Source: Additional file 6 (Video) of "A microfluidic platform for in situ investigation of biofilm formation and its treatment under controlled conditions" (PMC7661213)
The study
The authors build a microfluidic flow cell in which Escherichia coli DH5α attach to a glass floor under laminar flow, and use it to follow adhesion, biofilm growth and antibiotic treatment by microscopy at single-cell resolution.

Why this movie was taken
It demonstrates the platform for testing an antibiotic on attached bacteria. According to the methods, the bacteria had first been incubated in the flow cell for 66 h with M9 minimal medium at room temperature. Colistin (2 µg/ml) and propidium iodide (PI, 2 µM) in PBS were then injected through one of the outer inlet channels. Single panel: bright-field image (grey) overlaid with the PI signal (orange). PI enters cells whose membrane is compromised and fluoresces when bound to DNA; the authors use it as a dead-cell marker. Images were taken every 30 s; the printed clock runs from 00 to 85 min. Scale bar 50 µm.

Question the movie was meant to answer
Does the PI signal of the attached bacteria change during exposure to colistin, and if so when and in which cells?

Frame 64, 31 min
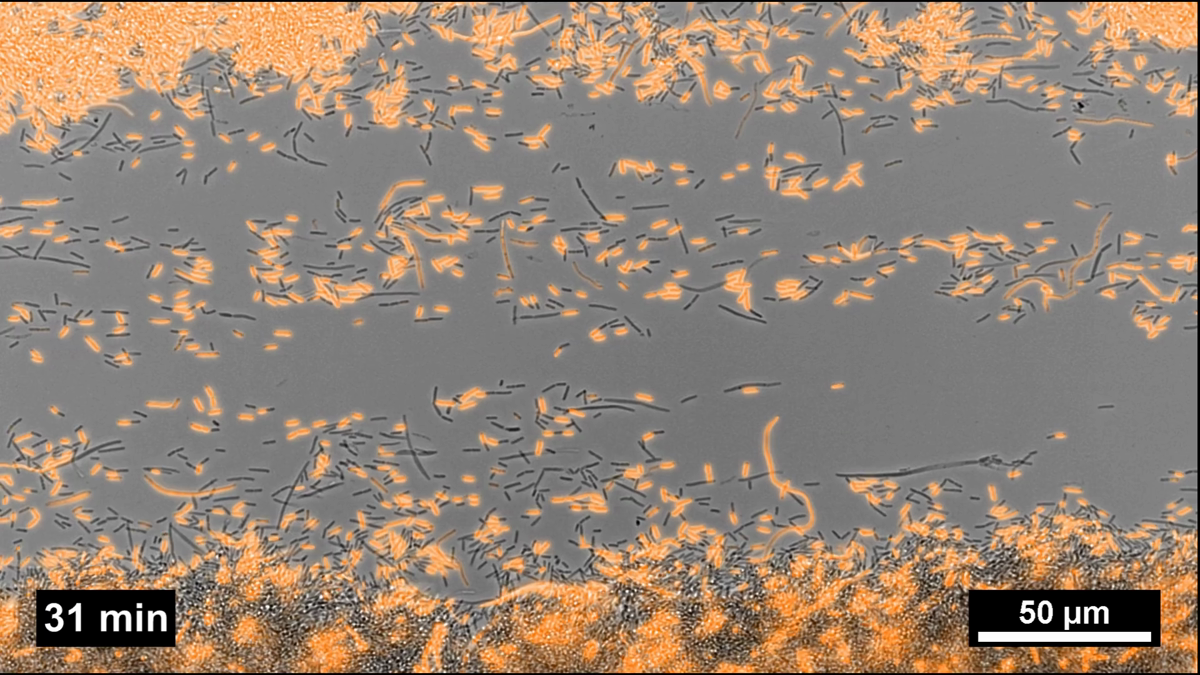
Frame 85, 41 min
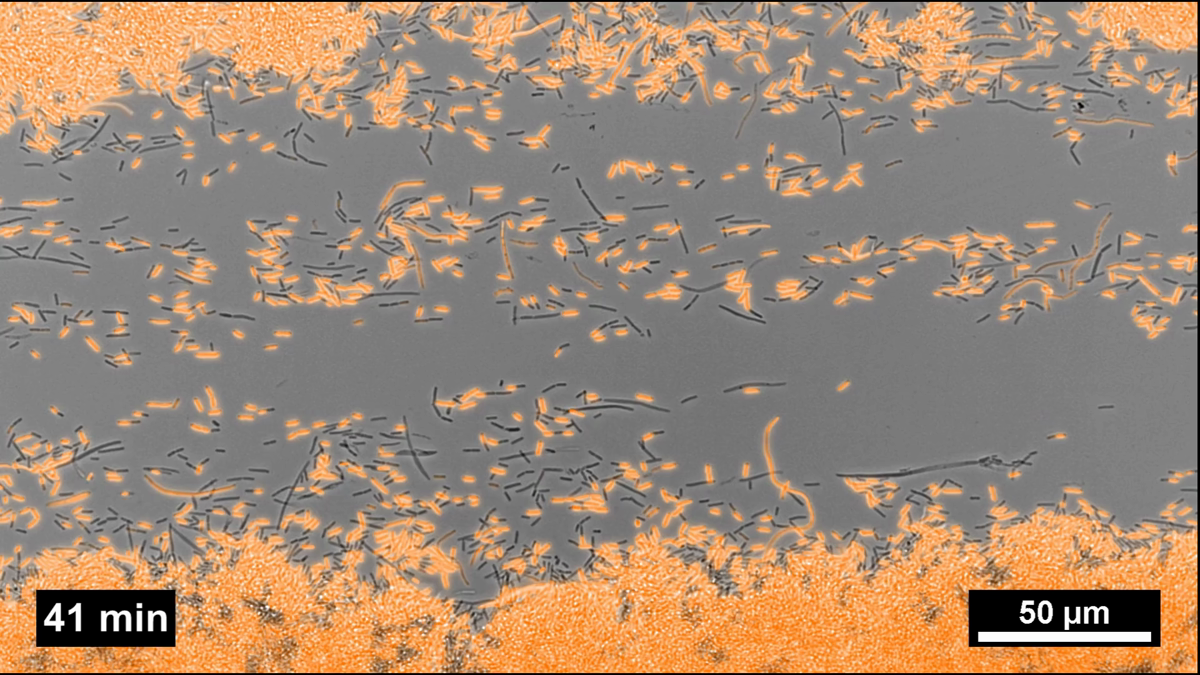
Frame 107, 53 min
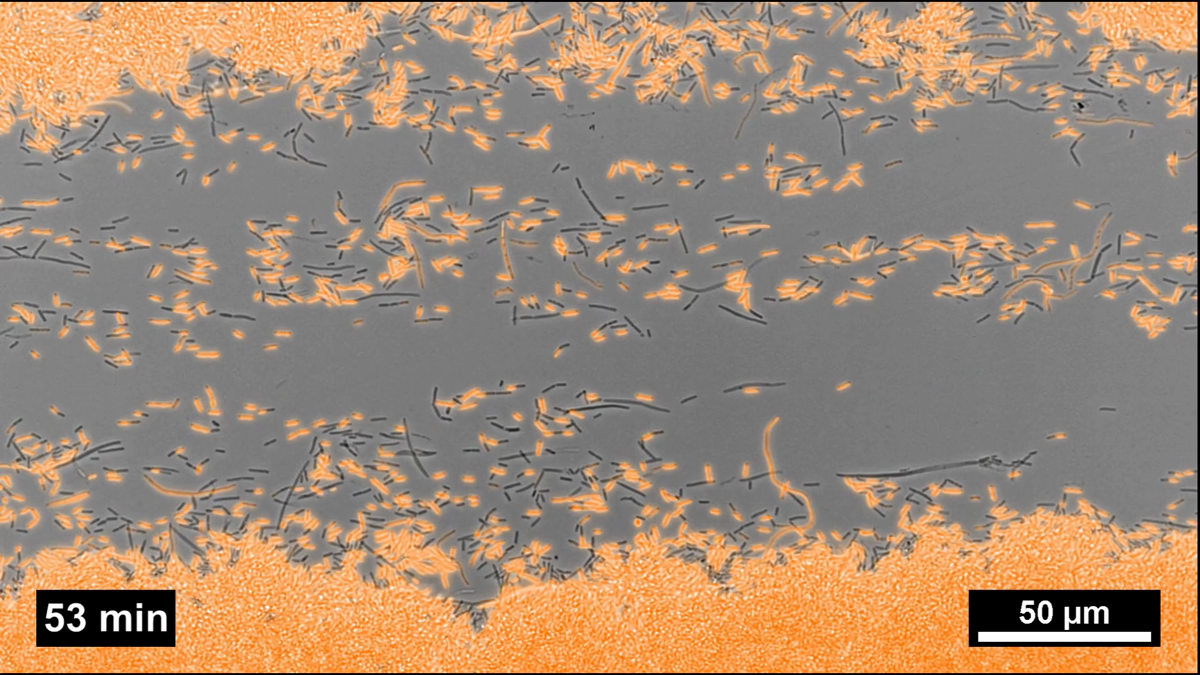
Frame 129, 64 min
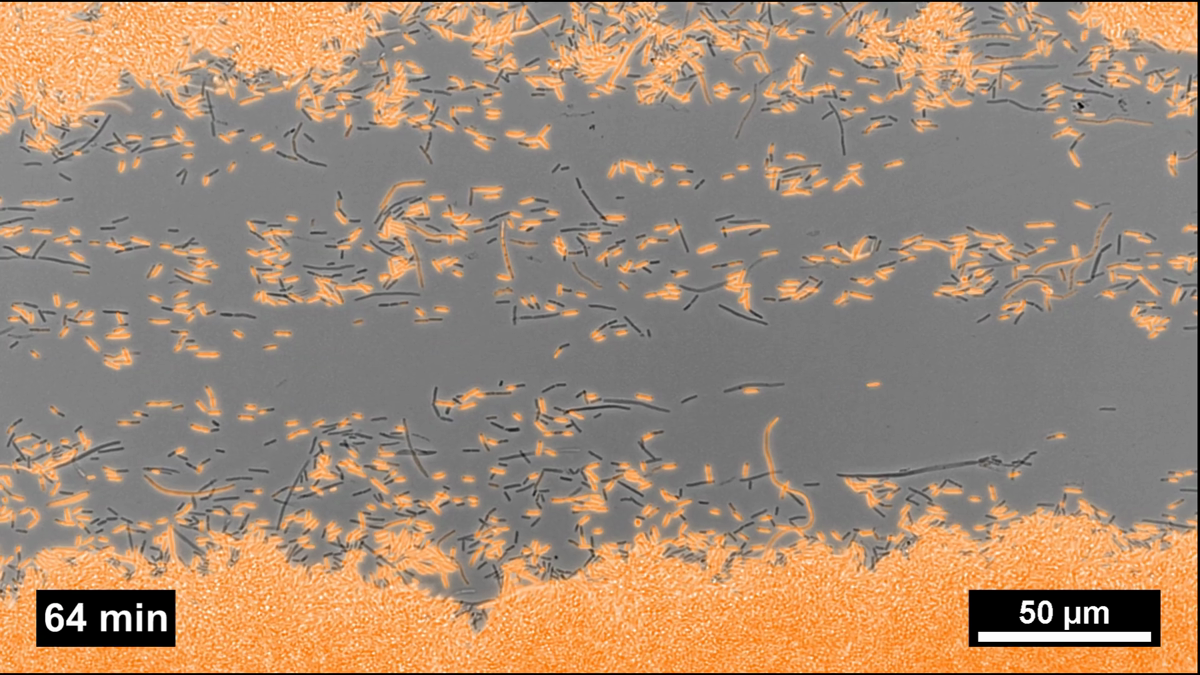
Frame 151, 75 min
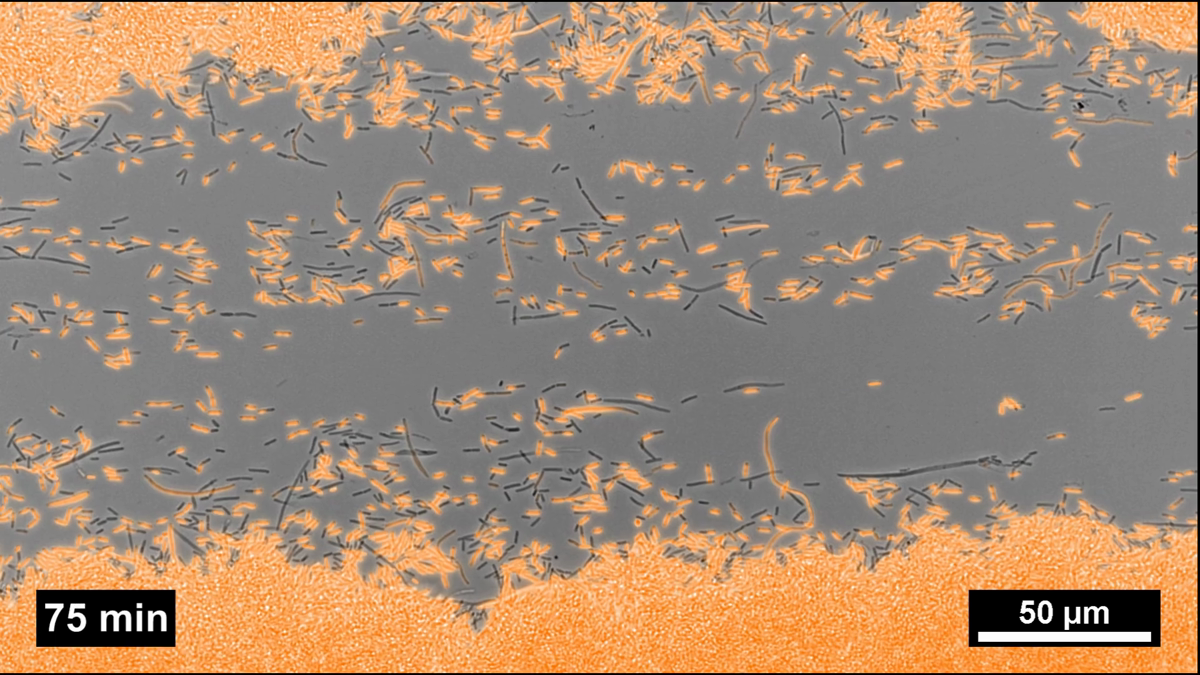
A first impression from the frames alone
Crowded cells lose membrane integrity almost completely, while exposed single cells keep a large intact minority. By about 49 min the dense interiors are almost wholly PI-labelled, yet many fully exposed rods, margin cells and the notch group exclude PI to 85 min. Classical biofilm protection and depletion of colistin by outer cells both predict the opposite. Possible causes are stickier or more energised cells in the communities, colistin concentrated on a dense lipid A surface, or damage passed on by lysing neighbours. Stacked cells could also hide intact ones.

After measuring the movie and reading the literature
Crowded bacteria look all dead; stacking could mislead
Under colistin, crowded mats of E. coli look almost wholly stained by a dead-cell dye while about 40% of the area of separate cells stays unstained, but two to three stacked layers behaving like the separate cells, reacting a few minutes late, would look nearly the same, so the movie cannot show that crowded cells are hit harder.

The deciding test cannot be run here: nobody has counted intact cells inside the mats, the number of layers is unknown, and there is no dye-only control.

The contrast itself is real in the one field recorded. In both crowded communities (2 of 2) the interior becomes almost wholly orange: 0.97 of pixels by about 49 min in the lower one and 0.94 in the upper one. Among resolved cells about 62% of cell area is labelled late; of 112 single rods, 45 (40%) are labelled at the end. Drift is negligible.

But these are different measurements. For single rods we count cells; for the mats we see a sum through depth. At one place diffuse orange overlaps sharp dark cells, and interior colour is at the display ceiling, following the grey image instead of the dye. I therefore asked whether stacked cells with the time course of the neighbouring sparse band would give the same picture. They nearly do: about 3 layer-equivalents delayed by 17 frames fit the lower mat (rmse 0.033), and about 2.3 delayed by 8 frames fit the upper (rmse 0.041). Without delay the fit is worse, and less than one layer fails. Both parameters were fitted, so this shows that stacking could suffice, not that it is the cause.

Across 218 tiles of resolved cells, labelling does not rise with density (rho 0.02), whereas it falls across the channel. 

Several measurements go the other way. The densest resolved class is more labelled (0.77, glow-inflated), the lower band has a weak trend (p 0.04), and unlabelled patches in the lower interior at 31 min become 94% covered against 23% of neighbouring rods. The fitted upper delay is longer than the measured lag of 3 frames. The paper calls its M9 biofilm thin relative to TSB, which could mean few layers, although its M9 movie turns optically dense by 46-61 h.

The lower mat reaches half its final label about 8.5 min after the sparse band. Such a lag is what slow penetration or depletion predicts, so the reader's statement that these predict the opposite fails for timing; the cause is untested.

The paper says only that a small fraction was alive after 80 min; Fig. 5 shows the contrast without comment. PI can overstate death in E. coli aggregates on glass, and colistin leaves a minority in P. aeruginosa biofilms. I take the observation as sound, the interpretation as undecided, and projection plus delay as most likely.

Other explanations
1) Crowded cells truly lose membrane integrity more completely (about 0.2). For: late filling in the lower interior (94% vs 23%), unlabelled rods at margins but almost none visible inside, densest resolved class 0.77, lower-band trend p 0.04. Against: no trend in 218 tiles overall; the upper community shows no late excess (16% of hole pixels vs 35% of 131 rods converted, though some holes are bare glass); stacking with delay fits both. An energy requirement is published for polymyxin B but energy state was not measured here.
2) PI on extracellular or released nucleic acid (about 0.1 as main cause). For: shown for E. coli on glass. Against: interiors start with about 1% of pixels labelled, which is weak because PI may only have been arriving; early label is in cell-shaped and diffuse patches. No PI-only control.
3) Different drug exposure across the flow: label falls from top to bottom. May explain bands; does not by itself explain lower interior vs adjacent band at the end.
4) Fading or movement of rods: 12 of 112, too few to explain the unlabelled minority.
5) Slow penetration or depletion: predicts a lag, and lags are seen (17 and 3 frames). So timing does not oppose classical protection, as the first reader held; whether it is the cause is untested.

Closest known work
PMC6482146 (opened), nearest: 24 h E. coli biofilm on glass about 96% PI-positive in situ, yet 68% metabolically active and 82% cultivable. Same: adherent E. coli aggregates can look falsely dead with PI. Differs: no drug, SYTO 9 co-stain, cause is extracellular nucleic acid rather than stacking.
PMC4762895 (opened): P. aeruginosa flow-cell biofilms, colistin, GFP/PI confocal: most of the biofilm becomes PI-positive, a few cells at the substratum survive and later migrate onto dead microcolonies. Same: dense community mostly labelled, tolerant minority. Differs: species, 10 µg/ml, hours to days, sectioned.
PMC12578643 (opened): polymyxin B needs metabolic activity to kill stationary-phase E. coli. Differs: no spatial comparison.
PMC6298785 (opened): E. coli cells absorb LL37 and spare others at high density; predicts more intact cells in crowds.
PMC12467774 (search entry only): review of community-mediated peptide resistance.
Left as new: only the unproven possibility that crowded E. coli end up more completely permeabilised than adjacent separate cells.

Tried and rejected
Drift as a cause. Brightness-based community mask missed part of the lower community; texture mask used instead, contaminated at the right frame border. Share by signed distance to the edge: glow hides dark cells inside and near mats, forcing the share to 1. Label brightness as a layer count: display at ceiling. First superposition without delay: matched only the end state, and tiles matched at frame 64 ended at about 0.80-0.87. First run of the delayed version returned nothing; repeated smaller. Superposition assumes random placement, simple addition and a fitted delay, so it shows sufficiency, not proof.

